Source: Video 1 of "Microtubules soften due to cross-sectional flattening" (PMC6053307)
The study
The authors use optical tweezers to stretch and compress single microtubules in vitro, measuring force and strain together to determine the filament's elastic properties. The microtubules are stabilised with GMPCPP and made from tubulin purified from bovine brain.

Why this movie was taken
It shows the basic experiment. Two neutravidin-coated silica beads, about 1 µm wide, are attached to biotin-labelled parts of one microtubule, each bead held in its own trap. One trap (detection) stays still and reports force; the other (manipulation) is moved in small steps towards and away from it, in repeated cycles. Single panel, fluorescence: the microtubule carries Alexa-647 (shown yellow) and is actively kept in the focal plane. Red circles mark approximate trap positions; they are drawn on, and their size is arbitrary. The beads are not visible in fluorescence. Scale bar 5 µm; the clock printed in the frames is in seconds, from 0 to 50.4 s.

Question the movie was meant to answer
How does the shape of the microtubule respond as the distance between the two traps is changed?

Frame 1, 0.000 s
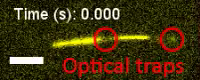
A single microtubule is held between two beads as an elastic beam, and it now lies almost straight, near rest or under slight load. It is a hollow tube about 25 nm wide, built from αβ-tubulin dimers joined head to tail into protofilaments that bond side by side. GMPCPP, a slowly hydrolysed GTP analogue, keeps the lattice from depolymerising, so shape changes should reflect mechanics rather than growth or shrinkage. Neutravidin grips the biotinylated tubulin. Moving one trap inward should compress the filament and can buckle it, while moving it outward pulls it taut. In other work microtubules have persistence lengths of millimetres, so thermal bending over this roughly 10 µm span should be small.

The labelled stretch between the traps is straight, while beyond one bead a free tail of about 6–7 µm continues at a slight tilt. That tail carries no load between the beads, so it can report how the filament pivots at its attachment. The tilt may mean a slight bend already, or off-axis attachment to the bead. Alexa-647 signal is weak at this bead and fades before the other, probably because the biotinylated parts carry little dye, so the filament's path there is inferred. The image alone cannot give the force.

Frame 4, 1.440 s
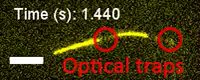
The microtubule is now being compressed and bends into a single smooth arch. The manipulation trap has moved in by roughly 0.3 µm, and the filament relieves most of that shortening by bowing sideways, since a thin, stiff tube bends far more easily than it shortens along its axis. The arch deepens over both steps with no sudden snap. That suggests gradual bending rather than a sharp buckling threshold, probably because the filament grips the side of each bead, so the load is off-axis and creates a bending moment from the start.

The free tail tilts from about 6° to about 17° and its tip swings over 1 µm, opposite to the arch, while staying nearly straight. The filament therefore stays continuous through the dim stretch at the stationary-side bead and pivots there, with the bead probably rotating in its trap. This supports using the tail as a pointer to the slope at the attachment. Nothing suggests kinking or breakage in the labelled lattice.

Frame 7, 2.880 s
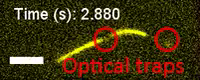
The manipulation trap keeps pressing inward, by about another 0.45 µm, and the microtubule bends further as one smooth arch. Its crest rises roughly 0.4 µm, while the labelled lattice stays continuous with no sharp corner. This fits bending spread along the tube, stretching protofilaments slightly on the outer face and compressing them on the inner face, rather than local collapse of the wall. Without the force trace, softening or subtle local flattening cannot be excluded.

The free tail rotates from about 17° to about 26° in two similar steps, so the attachment slope follows trap position without a sudden snap, strengthening the earlier reading of gradual, off-axis bending. The tail is only slightly bowed, as expected where no load acts. At the manipulation bead, the arch descends more steeply and the faint signal shifts to the side opposite the crest, so that bead is probably rotating too. The two attachments would then behave more like hinges than rigid clamps.

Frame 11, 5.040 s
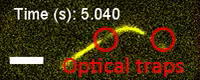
The microtubule is still being compressed, and it answers by bending more sharply around mid-span while staying continuous. The manipulation trap moves in by about another 0.55 µm in three similar steps, and the crest rises about 0.5 µm without a sudden jump. Curvature is now strongest near the crest, with straighter flanks toward the beads. That is expected of a hinged beam, where the bending moment grows with distance from the line of force. The crest remains rounded, with a radius of probably 3–4 µm. For a 25 nm tube this means only about 0.3–0.4% strain at the outer wall, so gentle elastic bending can explain the shape, although local softening or flattening remains possible.

The tail steepens from about 25° to 32° as the attachment keeps pivoting. Its far end dims, perhaps by leaving focus, and overlaps the caption, so this is not evidence of shortening.

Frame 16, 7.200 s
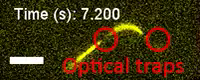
The microtubule is still being compressed and takes up the shortening by curling into a tighter arch, with no sudden collapse. The manipulation trap moves in by roughly 0.75 µm in small steps, but the crest rises only about 0.25–0.3 µm, less per micrometre than before. This need not mean stiffening: in an already bowed beam, each further shortening raises the crest less and goes more into steepening the flanks and turning the ends. The flank toward the manipulation bead indeed steepens by roughly 10°, from about 30° to 40°.

The tail rotates from about 32° to 39° and stays straight, so the stationary-side attachment is still pivoting with the load. The crest's radius is now probably near 3 µm, putting outer-wall strain at about 0.4%. The lattice shows no visible corner or break. Stronger curvature should favour flattening of the tube's cross-section, but that lies far below optical resolution, so only the force record could reveal such softening.

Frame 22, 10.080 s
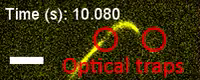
The microtubule is pushed to its tightest bend so far, then nearly holds its shape as the inward loading pauses. The manipulation trap advances about 0.6 µm by 9.36 s, then shows no clear movement to 10.08 s. The crest rises roughly 0.3 µm and the flank toward the manipulation bead steepens by a few degrees, to about 45°. The arch neither collapses nor visibly relaxes during the pause, as expected if trap separation sets an elastic bend. The pause may mark the turning point of the stroke, but no return is visible yet.

The crest's radius is probably about 2.5 µm, putting outer-wall strain near 0.5%, still without a visible kink.

The tail swings from about 39° to 45–50°, then holds or slips back by a few degrees, too little to call an event. Its far part now emerges beyond the caption, confirming that the earlier dimming was not shortening. It looks slightly bowed, perhaps from intrinsic curvature, drag or tilt out of focus, so its inner part is the better pointer to attachment slope.

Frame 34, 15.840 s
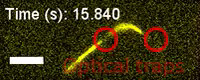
The microtubule passes its tightest bend at about 11.5 s and then begins to straighten as the compression is withdrawn. The pause at 10 s was not the turning point: the manipulation trap moves in by another 0.3 µm, to a drawn separation of about 7.0 µm. It starts back at the next step, first slowly, and has withdrawn by roughly 0.6 µm at 15.8 s. Between the traps the arch broadens, its crest ends about 0.3 µm lower than at 10 s, and the flank near the manipulation bead eases to about 40°. The strained lattice is probably giving back stored bending energy as the ends move apart.

The inner tail steepens briefly to just over 50° at the turning point, then turns back to about 40°, so the attachment pivots in reverse with the load. The whole tail is now visible, straight and about 7 µm long, which makes fixed intrinsic curvature a less likely cause of its earlier bow. The smooth recovery without a corner favours elastic bending, but only a full return could test for lasting deformation.

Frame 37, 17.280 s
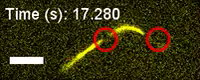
The microtubule keeps unbending as the manipulation trap draws back by roughly another 0.3 µm over two similar steps. Its crest sinks by about 0.2–0.3 µm, the arch broadens, and the flank toward the manipulation bead eases to about 30°. With less compression on the ends, the bent lattice can probably recover its shape by releasing elastic energy, as its stretched outer and compressed inner protofilaments return toward their rest lengths. No sudden snap or corner appears.

The free tail turns back from about 40° to 36°, so the stationary-side attachment is still unwinding with the load. By the estimated trap travel, the separation is now close to that at 7.2 s during compression, when the tail stood at about 39°. This rough match suggests that bending and unbending follow similar shapes, with little lag or lasting deformation so far. It cannot exclude small hysteresis or changes in stiffness, which would need the force record. The tail's full length remains visible, about 7 µm, though its far end is faint, perhaps slightly out of focus.

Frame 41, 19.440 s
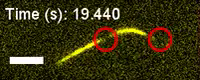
The microtubule continues to unload, straightening into a shallower arch that still carries some compression-induced bend. The manipulation trap backs out by roughly another 0.3 µm, the crest sinks by about 0.4 µm, and the flank near the manipulation bead eases from about 30° to 20–25°. The curve stays rounded and continuous, so the tightest bend has left no visible kink.

The tail, still about 7 µm long and straight, turns back from about 36° to 28°. Most of that comes in the first step, then it slows, probably because small trap steps, bead rotation and thermal motion combine unevenly.

The arch and tail now match a state passed during loading: at 3.6 s the crest stood equally high, with the tail at about 27°. The unloading shape therefore retraces the loading shape closely. The drawn trap separation does not: it is about 8.2 µm now and was 9.1 µm then. A shifted grip on the manipulation bead could explain this, but the drawn trap positions are only approximate, so the mismatch alone is weak evidence for lag or slippage.

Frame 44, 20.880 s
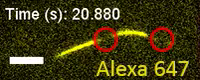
The microtubule keeps straightening as the manipulation trap withdraws by about another 0.3 µm, and it now holds only a shallow arch. The crest drops by roughly 0.3–0.4 µm and the flank near the manipulation bead relaxes from about 20–25° to 15°, with no corner left where the bend was tightest. The lattice is probably still giving back elastic bending energy, and the remaining bow suggests some residual compression, an off-axis bending moment, or both.

The free tail turns back in two steps, from about 28° to 24° to 20°, so the attachment keeps unwinding with the arch. At the same arch height during loading (2.2 s) it stood at about 21°, so arch and tail again retrace their inward path. The drawn trap separation is still about 1 µm smaller than at that matching shape. Imprecise drawn positions explain this more easily than lag in the filament, though slippage at the manipulation bead remains possible.

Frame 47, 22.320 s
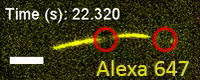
The microtubule is close to straight again, because the manipulation trap has drawn back about another 0.4 µm and removed most of the compression that kept it bowed. The crest sinks by roughly 0.4 µm over two similar steps, and the flank near the manipulation bead flattens from about 15° to 6–10°. The lattice now keeps only a faint, even curve, with no corner where the bend was tightest. Most of the bending therefore looks elastic, although a small lasting bend could still hide in this remaining bow.

The free tail turns back from about 20° to 15° to 11°, between its angles at 0 s (6°) and 1.4 s (16°), so the attachment is still unwinding with the arch. It stays slightly bowed with no load across it, so mild intrinsic curvature remains possible.

The drawn trap separation is still about 0.9 µm smaller than at the same bow during loading. The faint signal at the manipulation bead, however, is back about 10 µm from the stationary trap, within 0.2 µm of its place at 0 s, and lies off-centre in the drawn circle. If it marks the attachment, the circle is misplaced and the grip has held. If it marks only the filament's far end, a shifted bead is not excluded.

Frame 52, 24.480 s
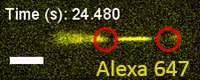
The microtubule has lost its visible bow and now lies straight along the line between the traps, as expected when compression gives way to light tension. The manipulation trap backs out by about 0.45 µm in three small steps. The shape passes close to its starting state near 23 s, and the arch is gone by 23.8 s. This return leaves no visible kink or lasting bend, which favours elastic bending, although straightness alone cannot give the force.

The free tail turns from about 11° to 7° to nearly 0°, past its starting angle of 6°, then broadens and dims as it fans out from the bead. The segment between the traps stays sharp, so the tail has most likely tilted out of the focal plane rather than fallen apart. Probably the filament grips the bead partly above or below its centre, and pulling rotates the bead to align the attachment with the force. Thermal swinging may add to the blur. The in-plane angle therefore no longer captures the full attachment slope.

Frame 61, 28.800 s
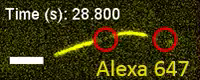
The microtubule stays straight under probable light tension until about 26 s, then enters a second compression and bows into one arch again. The manipulation trap moves inward by only about 0.5 µm, yet the crest rises by roughly 0.9 µm in gradual steps, because in a nearly straight beam a small shortening produces a large sideways deflection. The filament bends toward the same side as before, so off-axis attachments probably set the direction, although slight intrinsic curvature or a small memory of the first bend could contribute.

The free tail is again sharp and about 6–7 µm long as tension is released, and rotates from near 0° to about 5°, 12° and 19°. This reversal supports bead rotation tilting the tail out of focus under tension, rather than damage. The faint signal at the manipulation bead also shifts opposite the crest, so both attachments appear to pivot again. The repeated smooth shape shows no obvious weak spot left by the first cycle.

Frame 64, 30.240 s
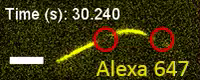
The second compression is bending the microtubule further into one smooth arch, and the response closely resembles the first cycle. The manipulation trap moves in by about 0.4 µm and the crest rises by only about 0.3 µm, less per micrometre than just before. The same geometric falloff appeared in the first stroke, so it need not mean stiffening. The flank toward the manipulation bead steepens from about 10° to 15–20°, and the lattice stays rounded, with no corner.

The free tail, still about 6 µm long, rotates from about 19° to 23° to 26° as the attachment pivots again. It stood at about 26° at 2.9 s, after some 0.75 µm of compression from near rest. Now the trap has moved in by about 0.9 µm, but from light tension, so the two agree within measurement error. That favours a reversible, elastic filament with grips that have not slipped far, although softening too slight to change the shape would show only in the force record.

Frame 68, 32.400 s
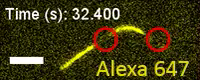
The microtubule is being pushed deeper into its second bend, and its lattice again spreads the curvature over a rounded, continuous arch. The manipulation trap moves in by about 0.6 µm in small steps, the crest rises by roughly 0.4 µm, and the flank toward the manipulation bead steepens from 15–20° to about 30°. Bending again concentrates around the crest, as expected when the ends pivot and the moment is largest far from the line of force.

The free tail rotates from about 26° to 30°, 32° and then 35°, so the stationary-side attachment keeps turning without a jump. In the first stroke the tail passed 32° and 39° after about 1.3 and 2.0 µm of inward travel. Now it reaches 35° after about 1.5 µm, so the two loadings follow nearly the same path, again favouring elastic bending with stable grips. The tail's end fades briefly near 30–32° and then sharpens, so it probably tilted out of focus rather than lost tubulin.

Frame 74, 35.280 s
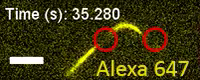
The microtubule is still being compressed and curls into a tighter arch. The manipulation trap moves in by about another 0.5 µm in small steps, the crest rises by roughly 0.4 µm, and the flank near the manipulation bead steepens from about 30° to 40°. The curve stays rounded, so the lattice still shows no weak spot or collapse where it was tightly bent before.

The free tail rotates from about 35° to 41°, barely moves over the next two steps, then reaches about 44°, so the stationary-side attachment keeps pivoting, though unevenly. Its far end dims and broadens near 33.8 s, then partly sharpens, probably from out-of-plane tilt or thermal motion.

At the same arch height in the first stroke (8.6 s) the tail stood at about 43°, at nearly the same drawn trap separation of 7.5 µm. Arch, tail and separation therefore all repeat within error, which favours elastic bending with a stable stationary-side grip. A softening too slight to change the shape would still show only in the force record.

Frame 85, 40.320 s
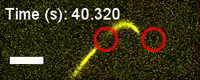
The microtubule reaches the tightest bend of its second cycle at about 38.9 s, and the compression then begins to ease. The manipulation trap moves in by about 0.6 µm, to a drawn separation of about 6.9 µm, then backs out by roughly 0.3 µm over two steps. The crest rises by only about 0.2 µm at the peak while the flank near the manipulation bead steepens from about 40° to 45°, so the strongly bowed beam again takes up shortening largely by turning its ends.

The free tail rotates from about 44° to just over 50° at the peak, then eases back to about 50°, staying straight. Its far end now runs out of view, so it has not shortened. Arch height, flank and tail peak close to their first-cycle values, with a crest still rounded at a radius of probably 2.5 µm. A second comparable bend without a visible kink argues against large accumulated damage or grip slippage. It cannot exclude cross-section flattening at peak curvature, which would recover on unloading and show only as softening in the force record.

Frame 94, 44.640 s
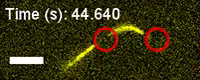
The microtubule is now clearly unloading for the second time: the manipulation trap backs out by roughly another 0.6 µm, continuing the withdrawal begun by 40 s. It moves slowly until about 44 s, then takes roughly half that distance in the last step. The crest sinks by about 0.5 µm, and the flank near the manipulation bead eases from about 45° to 30–35°. The curvature spreads into a broader arch with no corner left behind, so the lattice is probably returning bending energy stored at the tightest bend.

The free tail turns back from about 50° to 37–39°, hesitating near 46° before continuing, so the stationary-side attachment unwinds with the arch. At the same arch height it stood at about 36° during the first unloading (17.3 s) and 35° during this cycle's loading (32.4 s). These agree within a few degrees, again favouring repeatable elastic bending with a stable stationary-side grip. The tail's end is back in view, faint and probably tilted out of focus, so tubulin loss need not explain its dimness.

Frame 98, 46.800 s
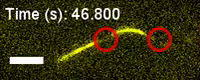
The microtubule keeps straightening as compression is withdrawn, and its second unloading is retracing the first. The manipulation trap backs out by about 0.3 µm in small, fairly even steps. The crest sinks by a similar amount, and the flank near the manipulation bead eases from about 30° to 25°. The arch stays rounded, so the lattice is probably still returning elastic bending energy, with protofilaments on the outer and inner faces relaxing toward their rest lengths.

The free tail turns back from about 37° to 32°, 30° and then 26°, so the stationary-side attachment unwinds without the hesitation seen earlier. At a similar flank slope in the first unloading (19.4 s) it stood at about 28°, equal within error, which again suggests stable grips and little lasting deformation. The tail's end is sharper than at 44.6 s and the tail remains about 6 µm long, supporting a return toward focus rather than tubulin loss. A slight bow remains between the traps, so full recovery is not yet tested.

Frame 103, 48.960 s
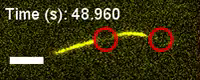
The microtubule is giving up most of its second bend, and a shallow, rounded arch remains. The manipulation trap withdraws by only about 0.3 µm, yet the crest sinks by roughly 0.5 µm and the flank near the manipulation bead eases from about 25° to 10–15°. This is the reverse of the geometry seen early in loading: as the beam nears straight, each small lengthening removes a large sideways deflection, so the faster flattening need not mean a change in stiffness.

The free tail barely turns at first, then swings from about 25° to 22° to 17°, so the stationary-side attachment unwinds faster late in the interval. In the first unloading the tail passed from 21° to 11° while the flank went from 15° to 6–10°, so this pairing falls on the same path and again favours elastic recovery with stable grips. The tail is now sharp to its end, about 6 µm long, supporting a return to focus. The remaining bow leaves full recovery untested.

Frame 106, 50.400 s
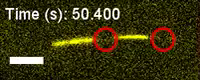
The microtubule has nearly completed its second recovery, losing almost all of its bow as the manipulation trap withdraws by about another 0.3 µm. The crest sinks by roughly 0.5 µm over two similar steps, and the flank near the manipulation bead flattens from 10–15° to within a few degrees of straight. No kink remains, so two cycles of strong bending leave no visible lasting deformation. Elastic bending is the simplest explanation.

The free tail turns from about 17° to 11° to 7°, back near its starting 6°, which argues against large grip slippage. It broadens in the last step, probably beginning to tilt out of focus as it did near straightness in the first cycle.

The labelled stretch still lies about 0.3 µm toward the arch side of the line between the approximate trap positions. This fits attachment to the beads' sides, though slight residual compression is possible. The movie ends before clear tension, and softening during bending remains a question for the force record.

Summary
A GMPCPP-stabilised microtubule, joined to two trapped beads through biotin–neutravidin, behaves as a thin elastic beam. It begins almost straight at 0 s. Pushing its ends together bows it smoothly into one arch, tightest at about 11.5 s, when the drawn trap separation has fallen from about 10 to about 7 µm. Bending is favoured because it costs far less energy than shortening the protofilaments. As compression is withdrawn the filament unbends, and it is straight, probably under light tension, by about 24–26 s. A second compression bends it the same way, peaking at about 38.9 s, and it is nearly straight again at 50.4 s. The free tail swings from about 6° to just over 50° and back to about 6° or less in each cycle, so the stationary-side attachment pivots. For a given arch height the tail angle repeats within a few degrees in all four strokes. At the crest the radius is roughly 2.5 µm, or about 0.5% strain at the outer wall. No kink, break or obvious lasting bend appears, so largely elastic bending is the simplest explanation.

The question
Bringing the traps together bends the microtubule into one continuous arch that deepens gradually and steepens at its ends, and moving them apart straightens it. The movie answers the question about shape clearly: compare 0 s (nearly straight), 11.52 s (most strongly bent), 22.32 s (nearly recovered), 38.88 s (bent again) and 50.40 s (recovered again), with the straight state at 24.48 s. It answers the mechanical side only partly. Force, axial stretch and softening cannot be read from the images. Near-straight shapes at 22.32 and 50.40 s occur with drawn trap separations about 1 µm smaller than at matching shapes in the first loading. At 23 s the faint signal at the manipulation bead is back where it started, about 10 µm from the stationary trap, while the drawn circle is not. Imprecise circles are therefore likelier than slippage, though if that signal marks only the filament's far end, a shifted bead is not excluded.

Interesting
1. The attachments pivot, and both compressions bend the filament to the same side. Off-axis grip on the bead surfaces probably creates a bending moment and removes a sharp buckling threshold. I am fairly confident of the pivoting, less of its cause. Track bead rotation with marked beads, vary bead size, and model the tail angle.

2. Curvature concentrates near the crest. Hinged ends alone could explain this, but the tube's cross-section might also flatten and soften there. In the study's companion simulation of a shorter microtubule (Video 2) the mid-length cross-section flattens while force stops rising, but nothing in this movie reports it, so I hold it only as a possibility here. Fit measured shapes and forces to a constant-stiffness beam, then compare microtubules with different protofilament numbers or added crosslinking proteins.

3. The lattice survives two tight bends without visible damage. Microtubules might therefore tolerate brief, strong bending, although this is one stabilised filament and nanometre-scale defects would be invisible. In other work, sustained bending and kinesin-driven buckling of GDP microtubules led to lattice damage, tubulin incorporation and, with buckling, breakage [PMC13159159]. Confidence is moderate for shape recovery and low for absence of damage. Apply many cycles, monitor stiffness, supply differently labelled tubulin to reveal repair sites, and compare GDP lattices.

